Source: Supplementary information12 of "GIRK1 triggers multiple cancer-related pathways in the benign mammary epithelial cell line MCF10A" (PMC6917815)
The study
The authors stably overexpress GIRK1 in the benign human mammary epithelial line MCF10A and the malignant breast cancer line MCF7, and compare gene expression, membrane potential and cell behaviour with wild-type and eGFP-only control lines.

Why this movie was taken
It is a representative scratch wound assay. The file has no descriptive caption; from the order in which the paper lists its videos it is probably the MCF7 eGFP control line, but the line and genotype are not certain. Cells were grown to 90% confluency, scratched with a 200 µl pipette tip (gap about 1 mm), rinsed and given fresh medium. MCF7 lines were imaged every 30 min for 36 h (MCF10A lines every 20 min for 24 h). One field is shown, with black side borders, no clock and no scale bar. The yellow and red overlays probably come from the authors' ImageJ analysis macro; their meaning is not stated, and they are probably not fluorescence.

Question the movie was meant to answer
Does the cell-free area of the scratch change over time, and if so how and how fast?

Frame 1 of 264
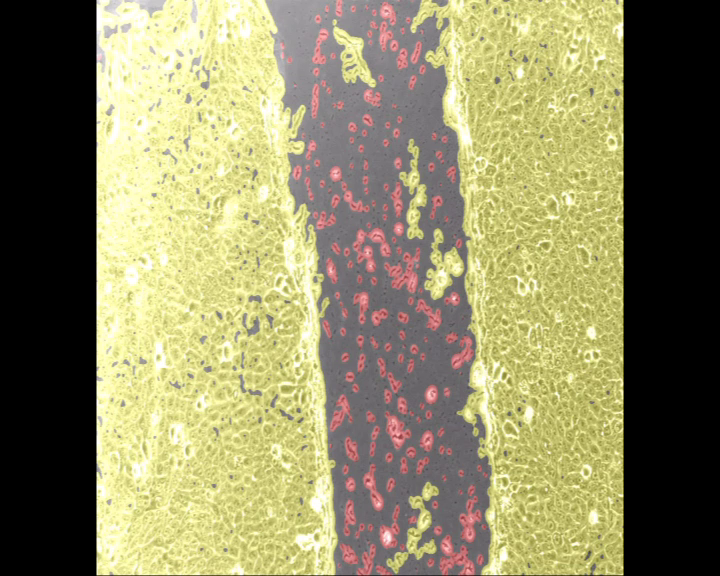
Two sheets of human mammary epithelial cells, probably the MCF7 eGFP control line, face each other across a fresh scratch. In such sheets, cadherin junctions couple neighbours while integrins grip the substrate. In other wounded epithelia, loss of contact on one side lets edge cells extend Rac-driven lamellipodia and pull on the cells behind them; over a day or more, division also adds cells. MCF7 cells typically advance slowly as a cohesive sheet. The assay asks how fast the cell-free area shrinks, giving a baseline against which GIRK1 can be judged: extra potassium conductance could shift membrane potential, and with it calcium entry, cell volume and motility.

The system appears to be just after injury. Both sheets are packed cobblestones, with small uncovered spots mostly in one of them, in keeping with near-confluent plating. The margins are thick and phase-bright, probably because the tip pushed up and compressed the cells there, and no broad, flat lamellipodia are evident yet. Many small rounded bodies and a few larger clumps remain in the gap, probably detached cells, fragments or survivors still attached. The overlay marks the sheets and larger clumps alike, and the smaller bodies differently, perhaps a size filter, so stranded clumps could affect the measured area.

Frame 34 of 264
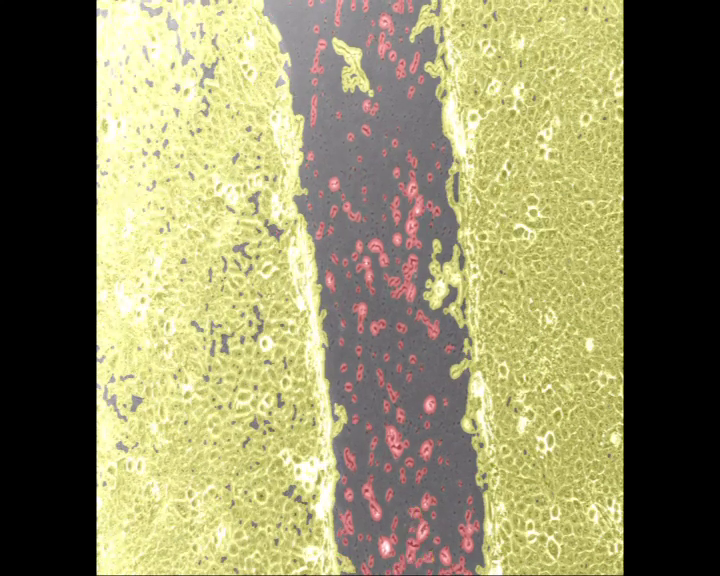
Both sheets have begun to close the wound, slowly and unevenly. The open area falls by about a tenth, and each margin creeps inward by up to about a cell width, most clearly along the upper half of the wound, while much of the lower left margin barely moves. Neighbours advance together, and no cells are seen breaking away, which fits MCF7 cells held by cadherin junctions. The front remains phase-bright with short lobes rather than broad lamellipodia. Along the upper half the bright rim itself travels inward with the margin on both sides, so cells there move as a body and are not only spreading out from under a fixed, compressed rim; unpacking of the rim could still add to the advance.

Remnants close to the margins become continuous with the sheets, first at the lower left and later on the right, whereas those in mid-gap hardly move and are probably inert or weakly attached. Small uncovered spots in the left sheet increase and shift; followers may be stretching or rearranging, though very flat cells could also escape detection. Two stranded clumps switch overlay class back and forth without moving, perhaps because they lie near a size limit, so some measured area change is not migration.

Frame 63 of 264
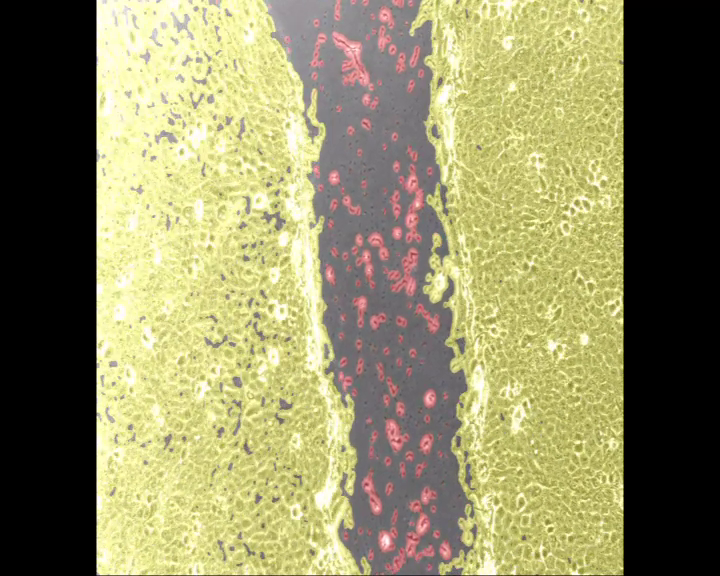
Both sheets keep closing the wound, and the lower left margin, which had barely moved, now joins in. Much of each front advances by one to two cell widths, over about 4 h if the file spans the full 36 h, with the largest gains along the lower half. No cells are seen leaving the sheets, so cadherin junctions probably still hold the edge as a cohesive front. Thinner cells now lie ahead of the phase-bright rim in places, notably along the lower margins, as if edge cells are spreading out of the compressed ridge.

The two sheets seem to follow their fronts differently. On the right, rows of cells well behind the edge also drift toward the wound, so followers are being drawn along or push from behind. On the left, inward movement is confined to cells near the edge while deeper cells do not follow, which should stretch the tissue in between.

The fronts incorporate nearby remnants at the lower left and lower right, while the mid-gap bodies stay put and are probably passive obstacles. A chain of remnants repeatedly joins and leaves the right sheet's mask, so this is segmentation rather than cell bridging. Uncovered spots in the left sheet rise and then fall again, so they are too unstable to count as proof of stretching.

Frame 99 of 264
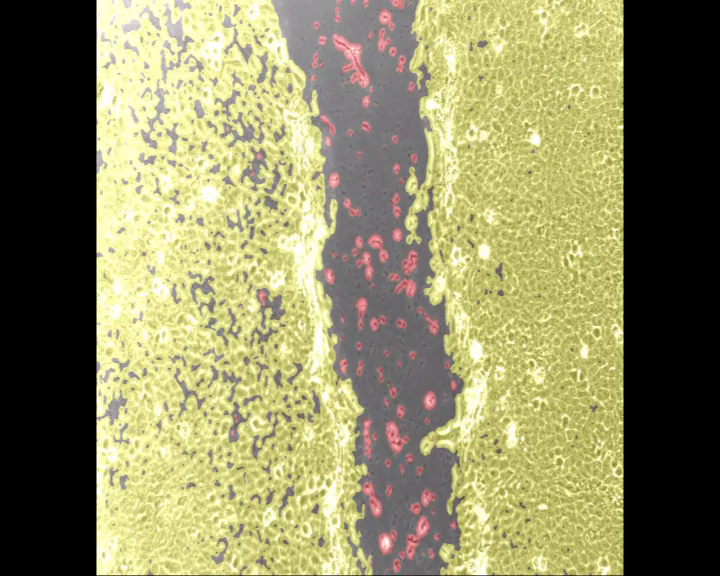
Both sheets keep closing the wound cohesively, with no clear change of pace. Most of each front gains about a cell width or less over roughly 5 h (if the file spans 36 h), and somewhat more along the lower half. No cells are seen breaking away.

At the lower right, edge cells throw out a wedge that gains about two cell widths between successive pictures, far faster than the rest of the front. It meets a stranded remnant and is still joined to it after about an hour, while the remnant itself does not move. The clear outline of the wedge makes it more convincing than the flickering remnant chains, and it is probably a burst of protrusion by a few linked edge cells; whether it will hold is open. Another remnant chain joins the upper right front. Just ahead of the lower left rim, a faint fringe with rows of small spots suggests flat lamellae, probably the Rac-driven protrusions that pull a sheet forward; the mask largely misses them and so slightly underestimates closure.

Uncovered spots in the left sheet become clearly more extensive. Left edge cells move toward the wound while cells deeper in that sheet do not, so stretching of followers is a fair explanation, although missed flat cells or uneven contrast remain possible.

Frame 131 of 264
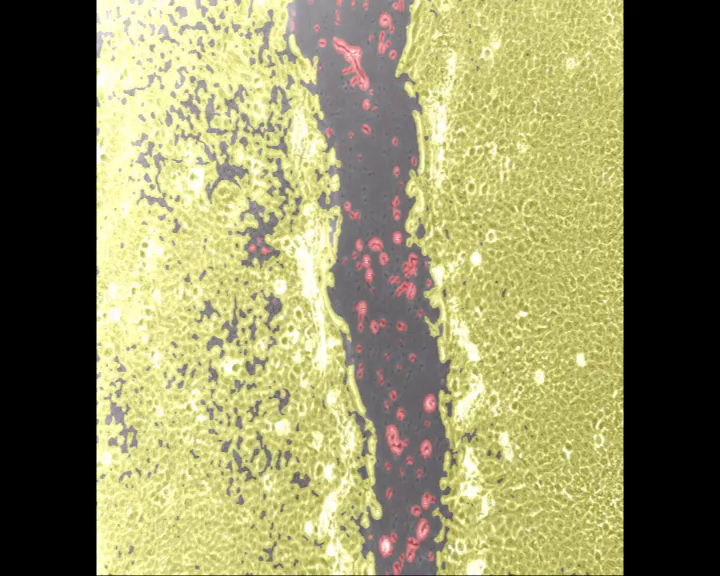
Both sheets keep closing the wound as cohesive fronts, most clearly along the lower half. Each margin gains roughly one cell width, more in places, over about 4 h (if the file spans 36 h), while the middle of the wound lags. The left front absorbs several remnants beside it; mid-gap bodies hardly move.

The lower right wedge withdraws completely within about half an hour, early in the interval, and leaves its remnant where it was. Edge cells had reached out and touched it without gaining lasting hold, so contact with a remnant does not by itself advance the front.

Edge cells now seem to lead with flat lamellae. Along the lower left, the mask traces a thin, smooth outer band with unmarked strips behind it, as expected where a visible leading edge borders thin, low-contrast cytoplasm. The phase-bright ridges on the left stay nearly in place as the front moves beyond them, so cells there are probably spreading out past a piled-up rim. In the middle of the right side the ridge still travels inward with the front, so that part of the sheet moves as a body. The smooth contour could also reflect a shared actin cable, which this contrast cannot show.

Uncovered spots in the left sheet fall, then rise again, which favours unstable detection over steady flattening.

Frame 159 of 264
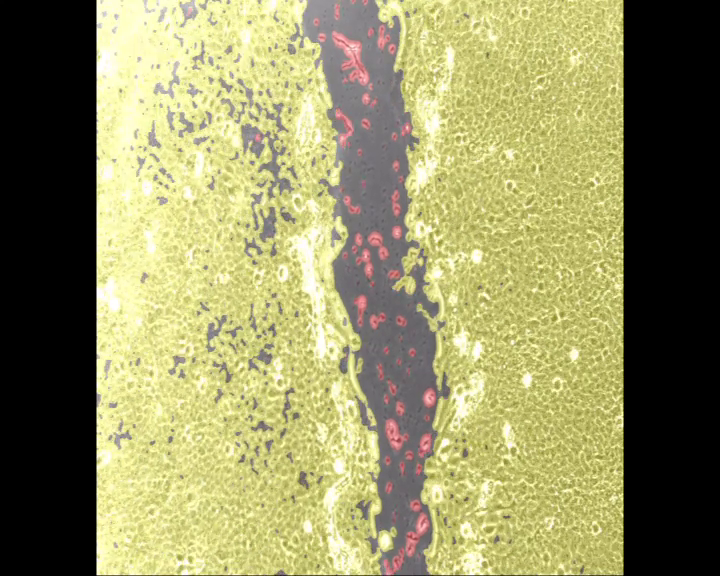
Both sheets keep closing the wound as cohesive fronts, and the right one now contributes strongly. Its lower margin gains about two cell widths over roughly 4 h (if the file spans 36 h), with about one along its upper part, while the left sheet advances most near the top. The middle still lags: the left margin scarcely moves beside its thickest phase-bright ridge, where piled-up cells may be slow to unpack and spread, though local substrate damage could also hold them back.

Thin lamellae probably lead the upper left front. Small edge fragments there are repeatedly marked like debris, and a curved strip ends up ahead of the counted margin, so the mask may again underestimate closure.

Late on, the right sheet's mask takes in a mid-gap remnant cluster that has barely moved. Edge cells may have reached it, but earlier joins reversed, so contact is unproven; a clump at the lower left already flickers this way.

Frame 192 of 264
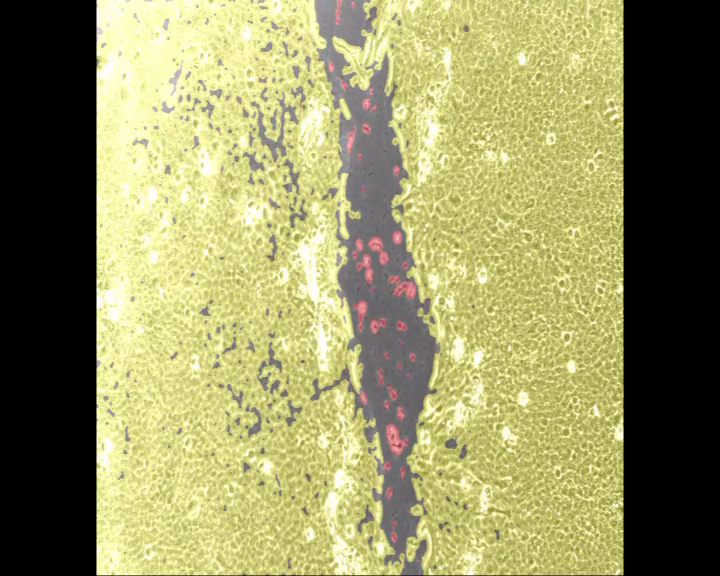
Both sheets keep closing the wound cohesively, and the lower end is now nearly shut. The right sheet does most of the work there, gaining about two cell widths over roughly 4.5 h (if the file spans 36 h) and roughly halving the gap. It also absorbs the lower clumps as it goes. The middle still lags, so the opening is becoming a spindle. Where margins come this close, filopodia and new cadherin contacts would be expected to join them, but no fusion is seen yet.

At the top, the right front reaches the large stranded remnant midway and stays joined to it; the remnant itself has barely moved, so edge cells probably spread to meet it. The mid-gap cluster that joined last time separated again soon after, so that contact was segmentation. On the upper left, a pale, smooth fringe lies beyond the mask, consistent with flat lamellae still escaping the count. Uncovered spots in the left sheet only fluctuate.

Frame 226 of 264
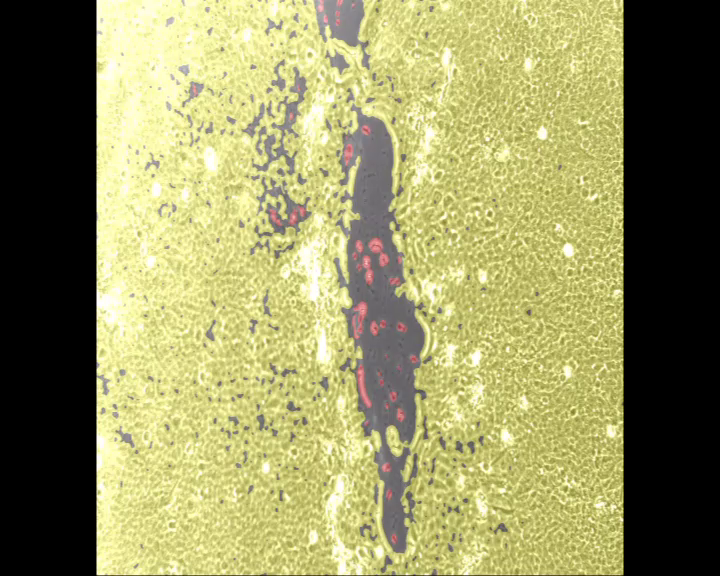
The two sheets now meet. About 2 h into this roughly 4.5 h interval (if the file spans 36 h), they first touch just below the large upper remnant. The contact is narrow at first and a cleft partly reopens, but by about 4 h into the interval the bridge has closed and thickened as the pocket beside it mostly fills, so this is more convincing than the earlier flickering contacts. The sheets also meet at the lower end in the second half of the interval. The main opening is therefore now enclosed by cells, whereas the smaller opening above the bridge runs out of the field and its far end cannot be judged. New cadherin junctions probably link opposing cells, though this contrast cannot show them. The remnant may have served as a foothold, so not all remnants are merely passive obstacles.

Below the bridge, the edge becomes a smooth concave arc continuous with the right margin. In other epithelia, actomyosin cables are strongest along such concave edges, while lamellipodia are more prominent where cells bulge into the gap (PMC4510701); either could act here.

The right sheet does most of the closing, gaining about one to two cell widths along the middle and lower wound. The left margin moves clearly only in its upper part. The right front absorbs the cluster beside it; the mid-gap bodies stay put, and the lower clump's late join is unproven.

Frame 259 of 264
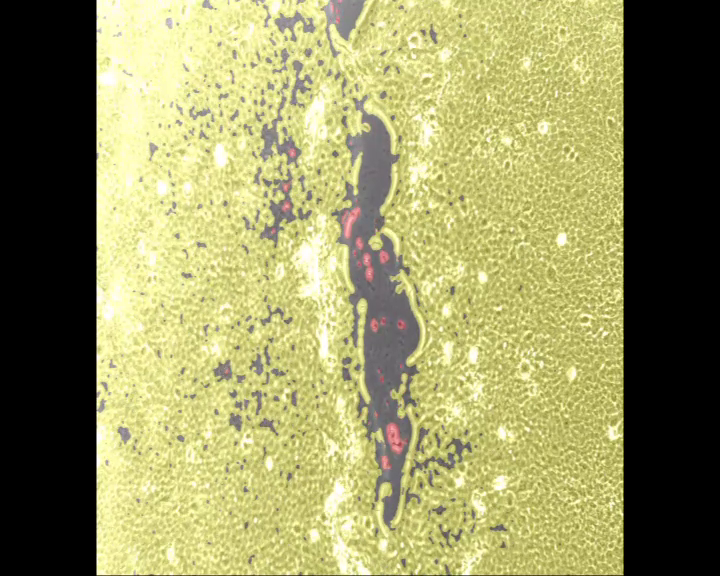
The sheets are now closing the wound mainly by shortening it from the lower end, where opposing margins meet progressively and the tip retreats by two to three cell widths over roughly 4.5 h (if the file spans 36 h). New cadherin contacts probably hold each gain. The bridge near the upper remnant persists, and the pocket above it narrows.

In the middle, the fronts mostly gain a cell width or less, but the right one bulges forward opposite the upper mid-gap bodies, making a waist that may be the next meeting point. Along the left margin, smooth strips alternate between classes, as expected for thin lamellae at the detection limit. Deep in both sheets, cells now barely drift, so the remaining closure comes mostly from the edge cells; crowding, contact with the opposing sheet or fewer free edges could each explain the slowdown.

The concave arc below the bridge barely moves, which weakens the contractile cable idea there. The lower clump separates again, so its join was segmentation; another mid-gap body joins the mask just now, unproven. Uncovered spots increase behind the lower right front, but cells there are becoming more closely packed, which argues against stretching and for missed flat or low-contrast cells. At this pace, complete closure is not close.

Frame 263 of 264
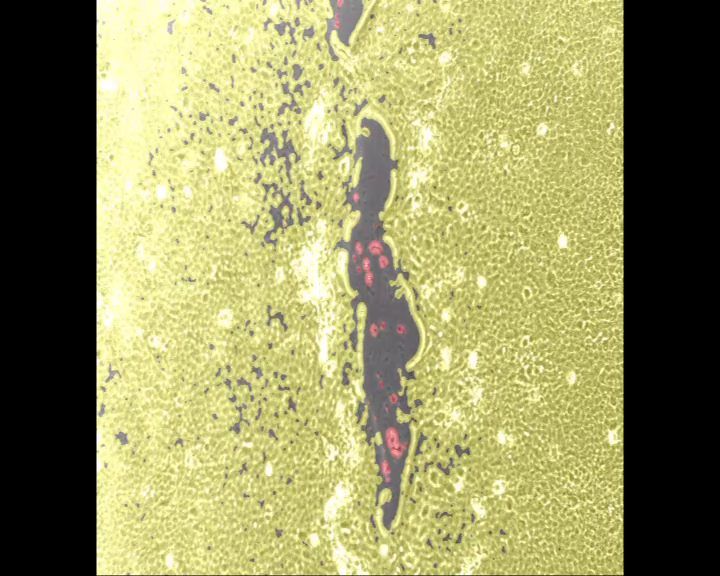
The sheets make no clear further advance in this short interval (about half an hour if the file spans 36 h), as expected for a front gaining only a cell width or two over several hours. The bridge and the lower closure both hold, in keeping with stable new junctions, but the waist has not met and an open spindle several cell widths across remains, plus the small opening above the bridge. The whole field shifts slightly, which mimics movement of the arc and lower tip.

The mid-gap body that joined the right sheet separates again, so that join was segmentation. A strip on the left margin returns to the sheet's mask, probably thin lamella.

Overall, this line closes most of its wound slowly and cohesively, by crawling and spreading at the edge together with inward drift of the right sheet behind it. The right sheet ends visibly more finely packed than it began, although it has expanded, so division probably adds cells during closure; single divisions were not followed. Any GIRK1 effect needs the matched lines.

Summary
Two epithelial sheets, probably an MCF7 line, close a scratch mainly by advancing as cohesive fronts. Cadherin junctions probably keep neighbours together while edge cells spread flat lamellae; none of these molecules is visible here. Times assume the file spans 36 h.

At the start, compressed phase-bright rims border a gap strewn with remnants. By about 8.5 h (frame 63) both fronts have moved inward unevenly. Through roughly the first 14 h, cells many rows deep in the right sheet drift toward the wound, whereas on the left only cells near the edge do. By about 21.5 h (frame 159) cells have spread well beyond parts of the old rims, and the middle lags beside the thickest left rim. From then on the right sheet does most of the closing. The sheets first touch beside a large remnant near 28.5 h, and that bridge is secure by about 30 h. They also meet at the lower end by about 30 h, and closure then proceeds partly by shortening from that end, while drift deep in both sheets nearly stops. At 36 h (frame 263) a narrow spindle and a small upper opening, which runs out of the field, remain. No cells are seen leaving the sheets. The right sheet becomes much more finely packed as it advances, so division probably contributes.

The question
Yes, the cell-free area shrinks substantially. Measured with stranded remnants counted as gap, it falls to about 75–80% of its starting value at frame 63, 43% at frame 159, 22% at frame 226 and 16% at frame 263. That is about 2.3–2.7% of the starting area per hour for most of the movie, and a little over 1% per hour at the end, when less open edge remains. Each front advances on average about one cell width every five to six hours, the right one further than the left (about 60% of the total).

The rate is answered only partly. Elapsed time is inferred: the file holds about 73 distinct pictures, which fits 36 h at 30 min and equally 24 h at 20 min, and the latter would make all rates 1.5 times faster. The gap is only about 15 cell widths across, which suggests a few tenths of a millimetre rather than 1 mm, but there is no scale bar. Thin lamellae and remnants switch class in the mask, and there is one field. A companion recording with more elongated cells is down to about a tenth of its gap by frame 159, so this sheet is slower per picture. Two companion files appear to show the same recording, so line identity inferred from file order is uncertain. In earlier work, overexpressing the full-length GIRK1a variant sped up wound closure in MCF-7 cells (PMC4983040); this single movie cannot test that.

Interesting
1. Cell spacing in the right sheet falls by roughly 30% from start to end, about a doubling of packing, although the sheet has expanded. Drift in from the field edge looks too small to explain this, so division is likely; a change in contrast could exaggerate it. Rounded, phase-bright cells and pairs come and go, as dividing cells would, but none was followed. Confidence is moderate. Counting labelled nuclei, with EdU and mitomycin C, would test it.

2. The two sheets move differently. Right-hand cells drift toward the wound many rows deep, and the middle of the right rim travels several cell widths with them. The rim also drifts inward along the upper left, but the thick mid-left ridge and the topmost right rim hardly move, and the deep left sheet stays put or drifts slightly away. Whole-sheet movement may dominate in one region and spreading past a fixed pile in another; early stretching of the left sheet would fit its many uncovered spots. Confidence is moderate for the motion and low for the cause. Cell tracking, traction microscopy and a barrier-made gap without crushed cells would help.

3. The first lasting bridge forms beside a large remnant. An earlier wedge of edge cells touched another remnant for about an hour and then withdrew, and some mid-gap bodies stay almost fixed throughout. Remnants may differ in viability or adhesion, and some may serve as footholds; chance is possible. Confidence is low. Viability dyes, E-cadherin imaging and placing or removing remnants would test this.

